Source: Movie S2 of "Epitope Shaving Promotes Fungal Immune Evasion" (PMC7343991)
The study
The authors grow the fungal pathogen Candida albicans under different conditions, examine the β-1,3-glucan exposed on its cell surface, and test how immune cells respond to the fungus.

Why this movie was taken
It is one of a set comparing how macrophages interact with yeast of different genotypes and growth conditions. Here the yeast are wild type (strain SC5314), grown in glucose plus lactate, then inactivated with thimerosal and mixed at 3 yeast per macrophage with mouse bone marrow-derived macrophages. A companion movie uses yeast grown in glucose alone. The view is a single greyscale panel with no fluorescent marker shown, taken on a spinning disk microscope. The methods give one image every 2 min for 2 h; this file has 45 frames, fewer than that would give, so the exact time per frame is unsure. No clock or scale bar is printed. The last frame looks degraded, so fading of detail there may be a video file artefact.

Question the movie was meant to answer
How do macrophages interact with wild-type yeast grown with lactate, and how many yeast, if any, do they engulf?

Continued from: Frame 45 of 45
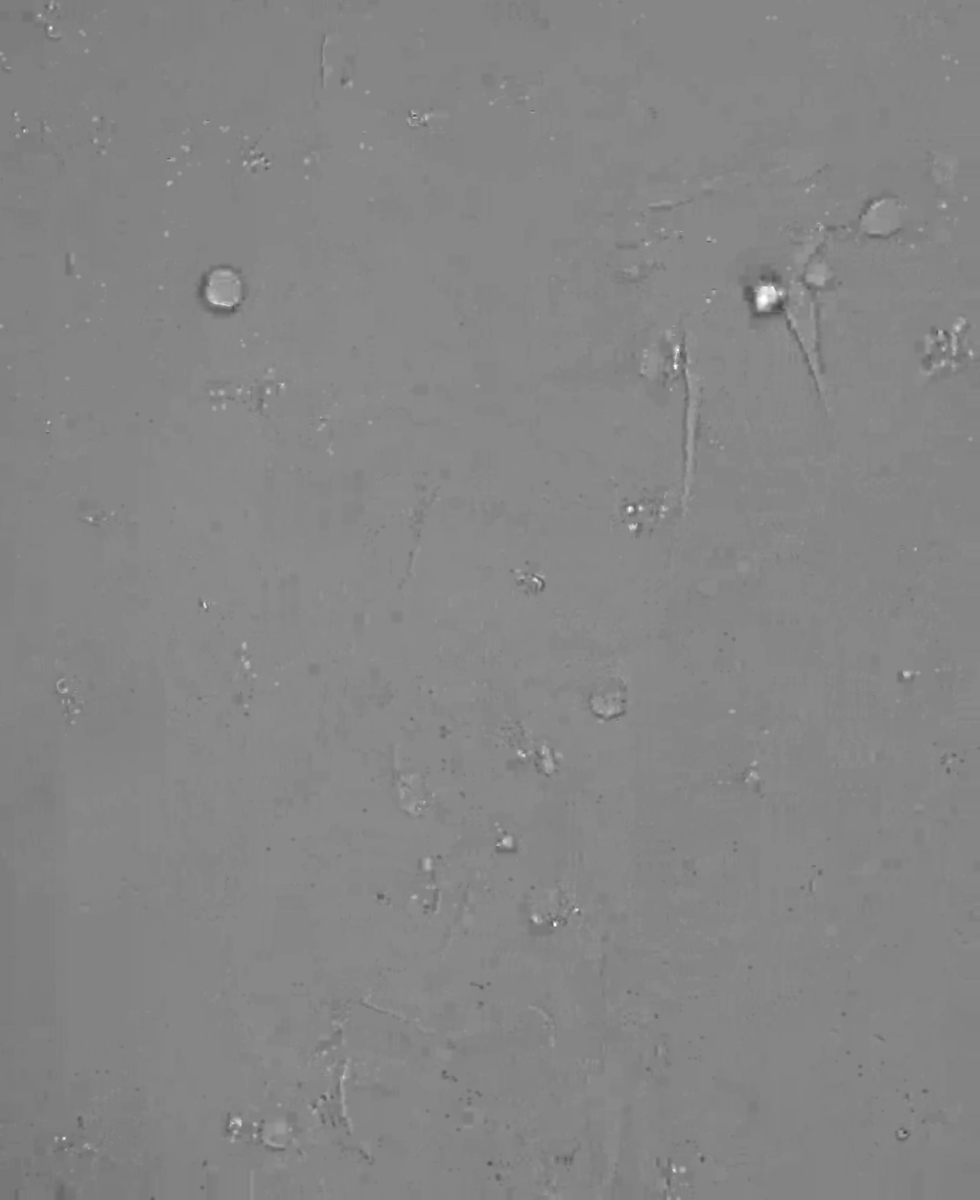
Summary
Macrophages find fungi by touching them. In other work, Dectin-1 binds exposed β-1,3-glucan and actin wraps the particle [PMC3694848], while outer mannan hides most glucan and lactate induces glucanases thought to shave off what remains exposed [PMC9765427]. Here the thimerosal-killed yeast are passive, so only macrophages or drift can move them. In frame 1 most yeast lie free, as budded pairs, chains and clusters, among flat, spindle-shaped and ruffled macrophages. Through frame 13 the macrophages draw in ruffles, round up and re-spread, probably through actomyosin contraction and re-adhesion, and some yeast stay at cell edges: a mother yeast with trailing buds at the far lower-left cell, yeast under the cell at the upper right margin, and a chain on a crawling cell in the crowded group. From frames 18 to 45 rounded cells keep changing shape. The upper-right cells are the most active, and the left-hand cell rounds, flattens and rounds again, so these changes are reversible. Yeast stay beside the crowded-group macrophage from about frame 19 to the end, but remain outside its outline. The frame interval is uncertain: 88 min at 2 min per frame, or about 2.7 min per frame if the file covers the full 2 h. Faint detail fades and then returns at frames 22, 26 and 40; the glucose movie does the same at these frames, so this comes from the video file and is not cell behaviour.

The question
The macrophages touch lactate-grown wild-type yeast and probably bind some, but I can confirm no engulfment: the count of demonstrated uptake events is zero. The movie answers the interaction part partly and the number engulfed only weakly. The best evidence for binding is the lasting contact at the far lower-left cell (frames 6–22) and in the crowded group (frames 19–45). The best uptake candidates are the chain that disappears from the crowded-group cell at frame 12, although it may only have been hidden, and the cluster beside the short spindle, which a cell ruffles around at frame 28 but partly leaves outside by frame 32. Low uptake would fit glucan masking. However, related work saw macrophages engulf lactate-exposed, fixed yeast, only more slowly than controls [PMC9765427], so internal yeast could have been missed here. Many yeast also remain free at the end of the glucose companion movie, so free yeast alone do not implicate lactate; that needs counts of internalised yeast in both.

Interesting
1. Binding may be uncoupled from engulfment. Yeast stay at the far lower-left and crowded-group macrophages while the cells change shape, which could mean a slow or stalled cup. Confidence is low to moderate, because overlap could mimic binding. Gentle washing, an actin reporter and an outside-only yeast stain would distinguish adhesion, stalled cups and uptake.

2. Some macrophages repeatedly contract and re-spread without visible yeast entry. This could be normal motility, a response to fungal contact or soluble material, or imaging stress. I am confident that some shape change is real, but not of its cause. Yeast-free and unilluminated controls, a viability dye and myosin inhibition would test this.

3. Many yeast remain in mother-bud pairs, chains and clusters. At the far lower-left cell the mother yeast overlaps the macrophage's outline around frames 16–18 while its buds stay outside, so chain shape may hinder wrapping independently of masking. In other work, macrophages bind most often at bud scars and mother–bud junctions, where glucan is most exposed [PMC9765427]. The grouping is clear, but its effect is a guess. Comparing sonicated single cells with intact chains, matched for glucan staining, would separate geometry from recognition.

